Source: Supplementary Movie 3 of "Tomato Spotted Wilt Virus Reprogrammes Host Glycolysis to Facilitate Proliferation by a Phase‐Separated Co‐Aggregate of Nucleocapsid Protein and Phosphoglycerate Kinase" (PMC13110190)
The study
The authors ask how the nucleocapsid protein (N) of tomato spotted wilt virus (TSWV) relates to a host glycolytic enzyme, phosphoglycerate kinase (NbPGK), in Nicotiana benthamiana leaves, and examine the intracellular inclusions that contain N.

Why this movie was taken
It is a FRAP (fluorescence recovery after photobleaching) test in living N. benthamiana leaf cells, made about 48 h after Agrobacterium infiltration. The cells express wild-type N and NbPGK, each fused to one half of YFP (BiFC: nYFP-N and cYFP-PGK). The signal, shown in green, reports where the two halves come together. Bright compact bodies are the inclusions under study. Single confocal channel, one panel. The printed clock runs from 0 to 3 min 13.7 s over 73 frames (about 2.7 s apart if evenly spaced). Scale bar 10 µm. The bleached region and the moment of bleaching are not labelled in the frames supplied.

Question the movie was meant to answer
After part of the fluorescence is bleached, how does the signal in the inclusion behave over time?

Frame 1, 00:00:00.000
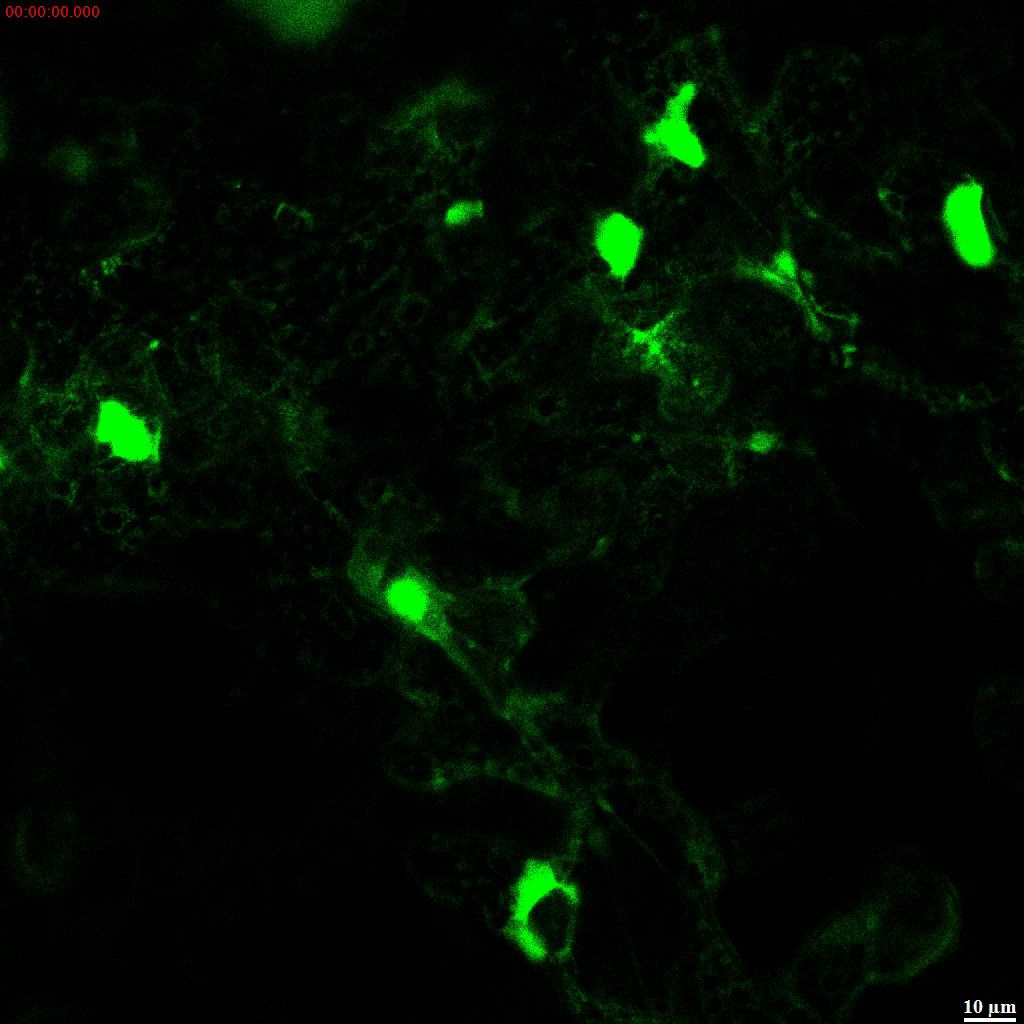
These leaf cells are making the TSWV nucleocapsid protein N and the host glycolytic enzyme NbPGK, each carrying half of YFP, so the signal marks places where N and NbPGK have come close enough for the halves to join. In infection, N coats viral RNA and self-associates; PGK normally makes ATP in glycolysis, and plants also have chloroplast forms. Here the paired proteins are concentrated in compact inclusions roughly 8–16 µm long, while a much weaker pool runs through the thin cytoplasm and its strands, around dark round gaps that are probably chloroplasts. The inclusions are angular, elongated or branched rather than uniformly round, and one wraps around a dark compartment, perhaps a nucleus. Such shapes could mean a stiff or crowded material, or a fluid one squeezed between vacuole and organelles; shape alone cannot decide.

Bleaching will test this: mobile complexes should refill a bleached zone, whereas locked ones should leave it dark. Because joined YFP halves are generally considered essentially irreversible, refilling would mainly report movement of already assembled complexes, not fresh binding. No inclusion yet shows an obvious bleached gap, so this is probably the pre-bleach state, although the brightest bodies look saturated, which would hide modest internal differences.

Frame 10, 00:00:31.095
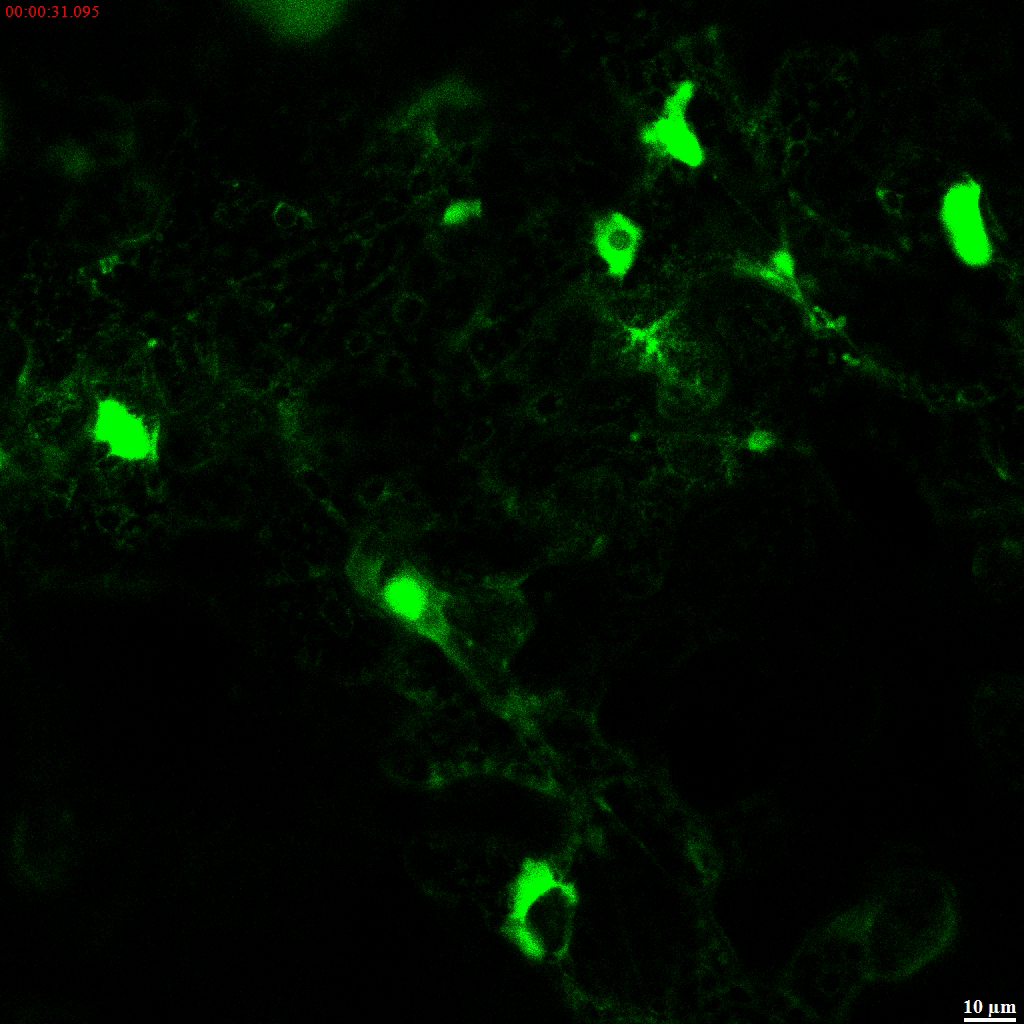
The N–PGK complexes in one compact inclusion have now been bleached, and a small share of the lost signal has already returned. Between about 5 and 15 s a round dark zone, about 4.9 µm across, appears inside this body while the other inclusions stay bright, which confirms that the opening frames were pre-bleach. By 31 s roughly 15% of the visible loss is regained, faster at first than over the next seconds, which fits a small mobile pool; YFP molecules recovering from a reversible dark state could also contribute. The zone is still sharply bordered, and freely diffusing complexes would be expected to blur such an edge within seconds, so most here are probably held, perhaps by N self-association or binding to RNA.

The loss is not confined to the zone. One flank of the same inclusion, several micrometres from the centre, also drops by about a third. Bleaching light may have spread, or mobile complexes may have been bleached while passing through the zone. The surrounding cytoplasm is not frozen: along a nearby strand, small N–PGK-positive beads and threads rearrange from frame to frame, probably carried by actomyosin-driven streaming, so the low mobility seems to belong to the inclusion.

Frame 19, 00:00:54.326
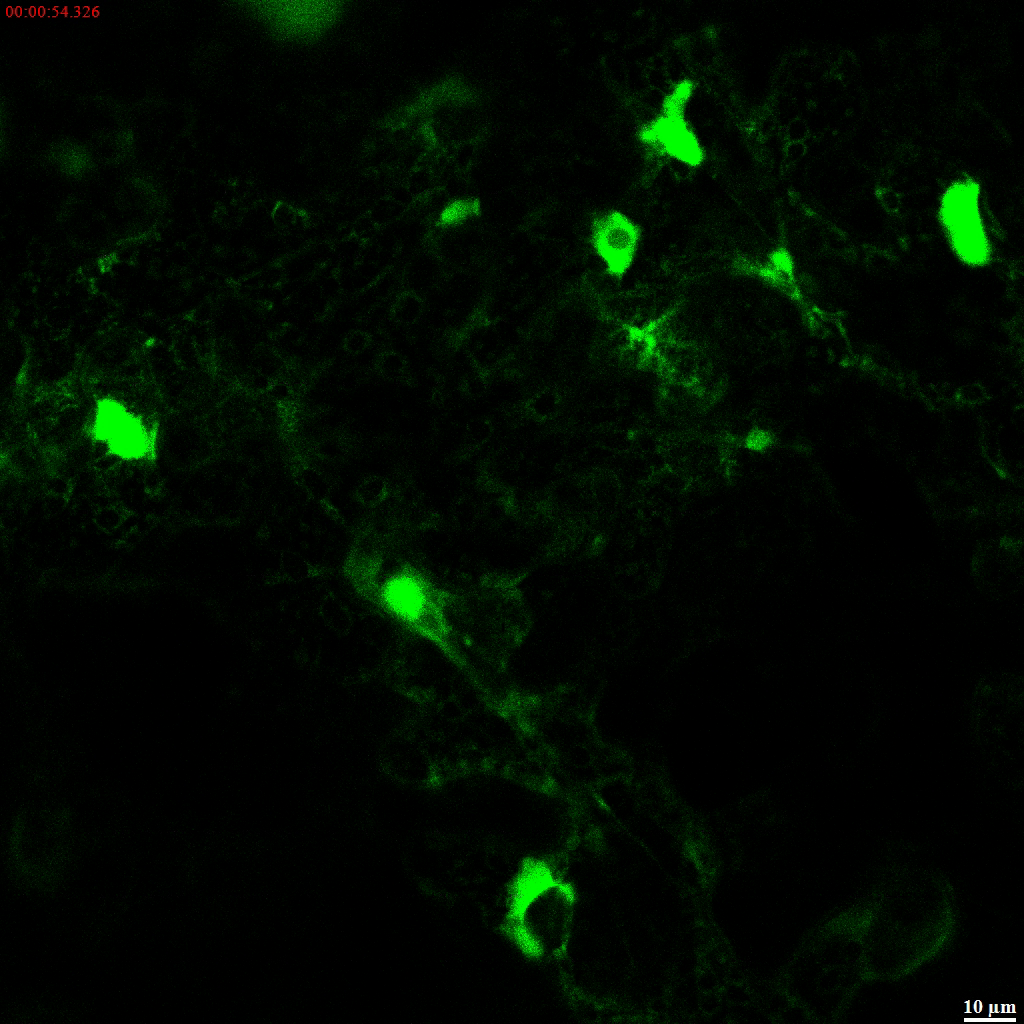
The bleached inclusion is exchanging material, but slowly: 40–50 s after bleaching, its dark zone has regained a little over a fifth of the visible loss and stands out less from the surrounding body, yet its round outline is still easy to trace. The zone brightens over nearly its whole width instead of closing in from its edge, and it stays almost as wide as just after bleaching. Slow unbinding from an N-rich network, with mobile complexes then spreading quickly between binding sites, would fill it this way; so would material arriving from above or below the focal plane. Simple slow diffusion from the unbleached rim should blur the edge first, so it fits less well, although the rim remains the nearest large reservoir.

The neighbouring inclusions keep their angular outlines. They lie many micrometres apart, so their failure to fuse says little about how fluid they are. Meanwhile the cytoplasm keeps moving: a bead at the strand tip has dispersed by about 39 s, another at the foot of the strand fades more slowly, and the fine threads keep rearranging, so the cells still look active.

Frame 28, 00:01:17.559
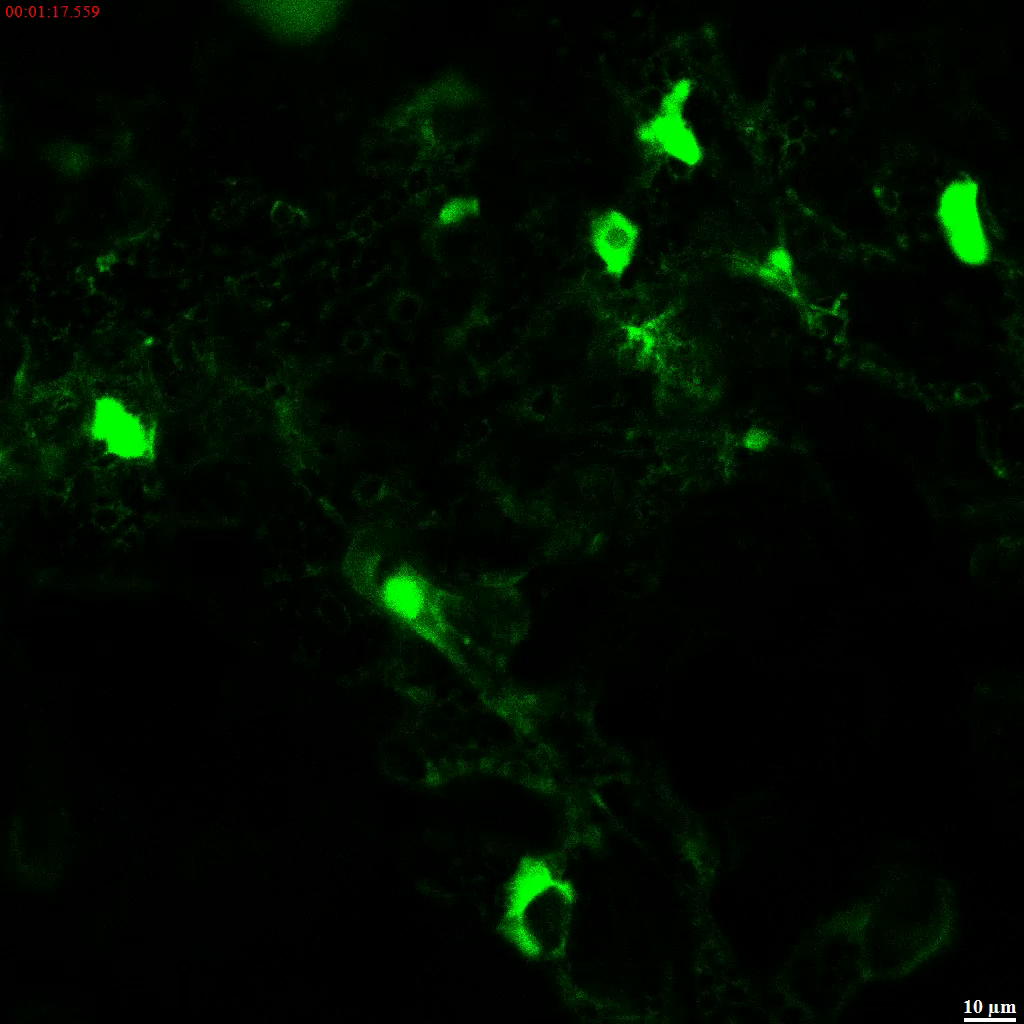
The bleached inclusion keeps recovering, but very slowly. About 65 s after bleaching, the dark zone remains round and easy to trace; it has regained about a quarter of the visible loss, only a few percent more than at 54 s. The weak cytoplasmic signal fell by a few percent over the same interval, so repeated imaging or a small focus shift is probably hiding part of the gain, and corrected for that fade the recovery is nearer a third. Exchange has therefore slowed since the first seconds after bleaching but has not stopped, which fits a quickly mobile minority and a larger share of complexes that leave the N-rich network only slowly.

Cytoplasm a few micrometres away moves much faster: at the end of the nearby strand, fine threads fork and, over roughly the last 10 s, push out a hooked side branch. Streaming along actin or remodelling of ER-associated cytoplasm could do this. The inclusions meanwhile keep their angular shapes, so this movement around them does not visibly mix or reshape their contents.

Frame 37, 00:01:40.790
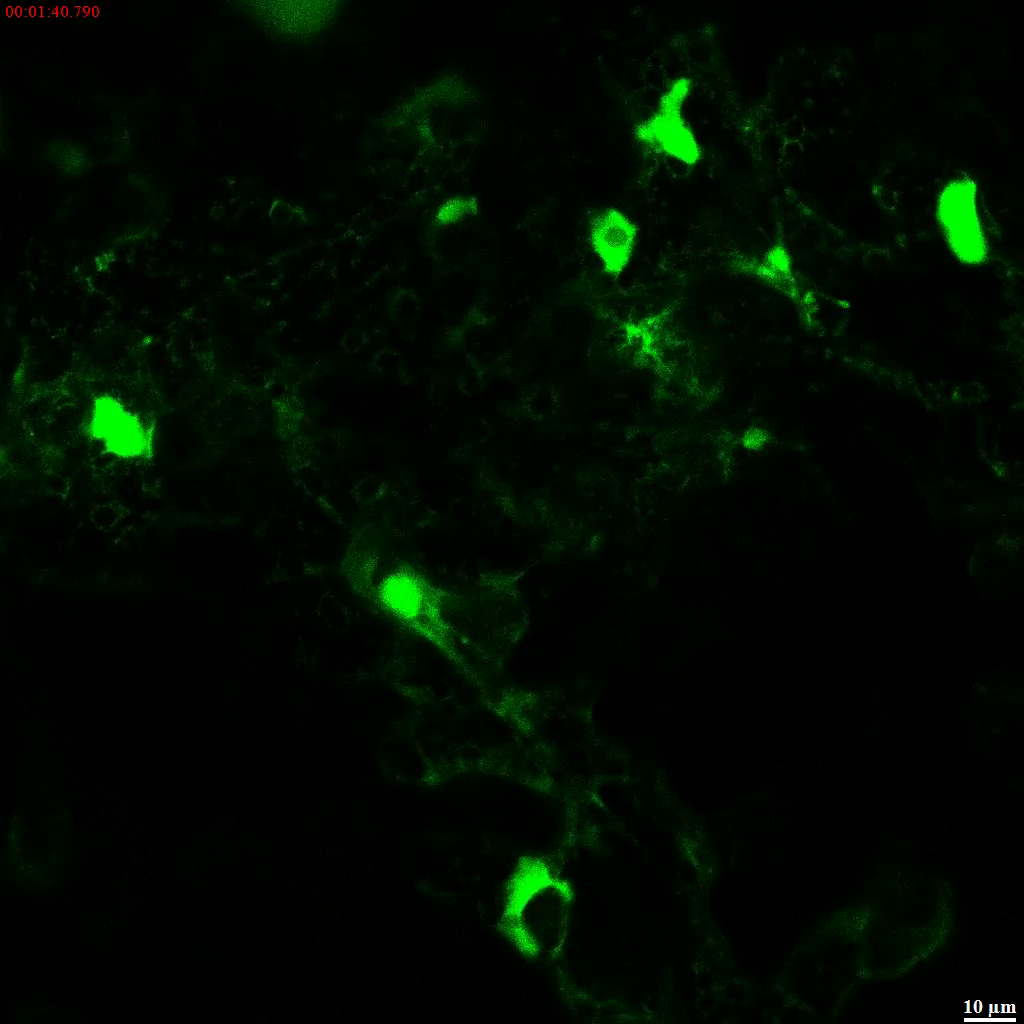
The N-PGK inclusion is still exchanging its complexes slowly. Nearly 90 s after bleaching, the round dim zone remains easy to trace inside the bright body, but it has regained about 35% of the visible loss, up from about a quarter at 1 min 18 s, while the rim and cytoplasm hardly change. That gain is hard to see by eye but steady. The zone still narrows very little, so its centre and margin are refilling at similar rates, which again favours slow unbinding or supply from other depths over a front advancing from the rim. An immobile pool remains possible, although its size cannot be judged while recovery continues.

The adjacent cytoplasm remodels far faster. The hooked side branch at the end of the nearby strand collapses within a few seconds; then, over roughly the last 10 s, a new thread several micrometres long reaches outward and ends in a bright bead. Actomyosin-driven pulling of ER or cytoplasmic strands is a likely cause, but neither is labelled. Because N-PGK signal moves with these threads while the neighbouring inclusions keep their angular outlines, the cell's transport machinery still appears active, and the slow recovery probably reflects the inclusion's own material.

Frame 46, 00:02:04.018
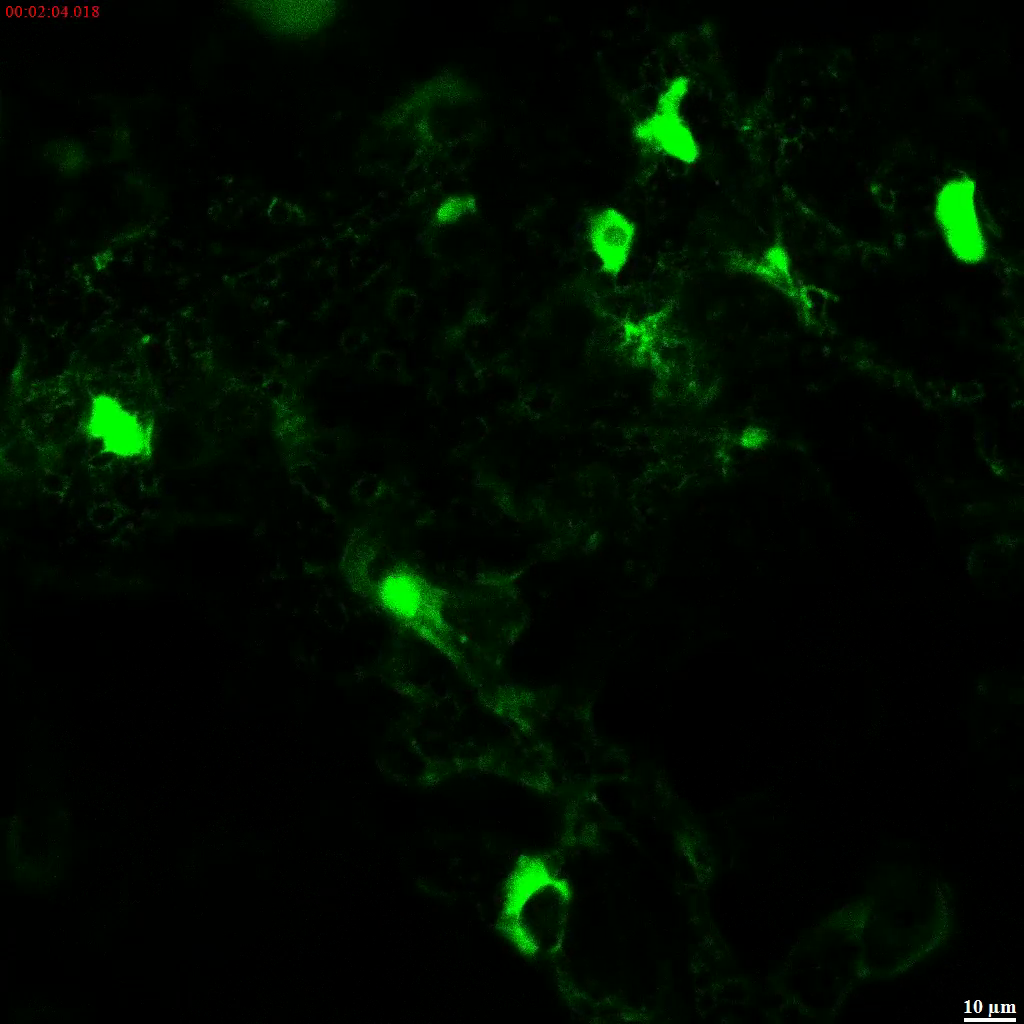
The bleached inclusion still exchanges its N-PGK complexes very slowly: nearly 110 s after bleaching, the round dim zone keeps a traceable edge, with only a marginal gain over this interval, and less than half of the visible loss is regained. For a spot about 2.4 µm in radius, that would put effective mobility at roughly 0.01 µm²/s or lower, hundreds of times or more below typical free cytosolic proteins. It is a rough estimate, but it favours binding or dense packing over a freely mixing interior. BiFC may itself contribute, because nearly irreversible YFP joining (PMC4100113) holds N and PGK together. It is unlikely to be the whole cause: in the paper's companion recording of inclusions made by N with an intact YFP, a bleached zone also refills gradually and incompletely, so self-associating N can probably slow exchange without it.

On the nearby strand, the outgrown thread straightens within seconds, lengthens again until about 1 min 56 s, then shortens and bends into a fork, without an obvious bead at its tip. This reversible reach and retreat fits motor-driven cytoplasmic or ER remodelling better than steady growth, and the neighbouring inclusions keep their shapes throughout.

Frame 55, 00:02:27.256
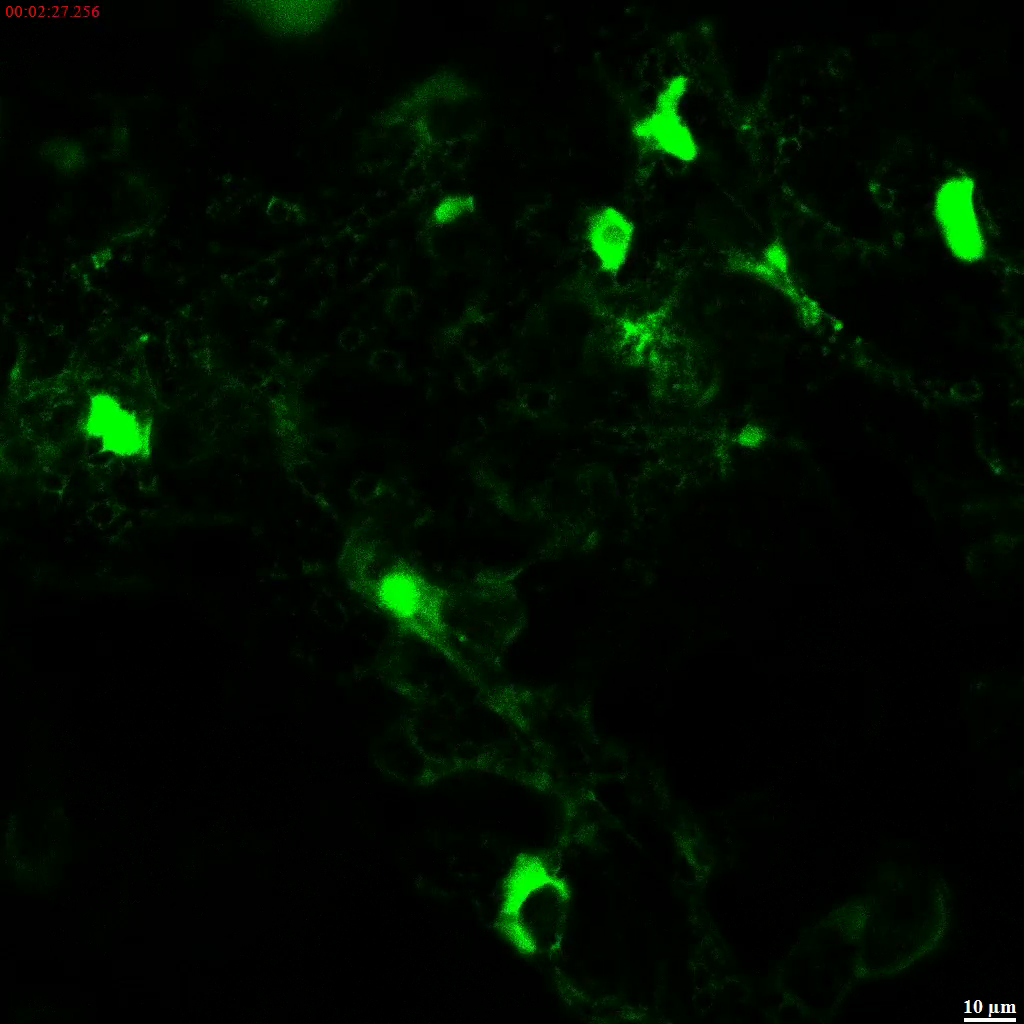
The N-PGK inclusion has now regained about half of the visible loss. About 135 s after bleaching, the dim zone is clearly brighter than at 2 min 4 s, when it had regained little more than a third, and its edge is softening, although its outline can still be followed. The cytoplasm brightens by only about 5% over the same interval, so a slight focus change can explain some of this gain but not most of it. A half-time of roughly 2 min or more fits complexes that leave an N-rich network slowly. It is provisional, because the saturated pre-bleach signal hides how much was lost.

The cytoplasm outside is again much more mobile. At the end of the nearby strand, the fork folds back into a compact tangle within about 8 s. A loop then reaches out several micrometres by about 2 min 17 s and gives way to discrete beads, one of them about 5 µm beyond the tip by 2 min 22 s. The beads could be N-PGK granules travelling on the strand, or a thin thread breaking up or leaving focus. In other work, TSWV nucleocapsids move along the ER and actin with the help of myosin XI-K (PMC4749231), which makes transport plausible here. No bead visibly joins the bleached inclusion, so this traffic does not explain its filling.

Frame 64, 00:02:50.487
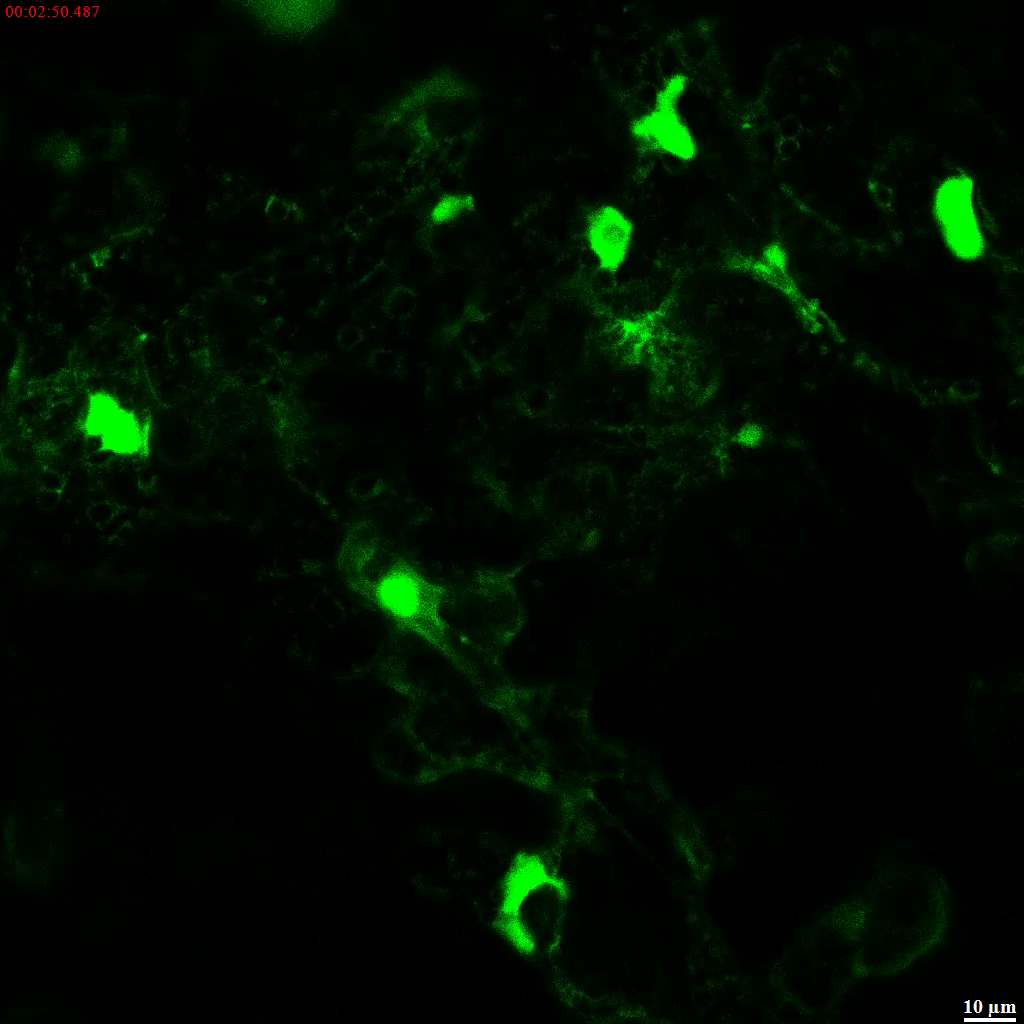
The bleached inclusion continues to exchange N-PGK complexes: about 155-160 s after bleaching, its round dim zone has become fainter than at 2 min 27 s and has regained nearly two thirds of the visible loss. Its edge, sharp for most of the movie, is now blurred. The flank that lost signal during bleaching is also a little brighter. The inclusion is thus recovering beyond the bleached zone, so its own rim cannot be the only possible source; supply from the cytoplasm or from other depths may help. Slow unbinding within an N network or passage through a very crowded interior could each set this pace. The cytoplasm also brightens by several percent, so a focus change probably adds to the gain, and near-saturated signal can make the gap look fuller than it is.

Near the strand tip, a bead lies several micrometres out by 2 min 32 s, lingers for about 5 s, then is gone by 2 min 40 s, so it probably paused before moving on or left focus. A fine thread reaches out, curls back into a small hook, and extends again by 2 min 50 s. The neighbouring inclusions do not change shape.

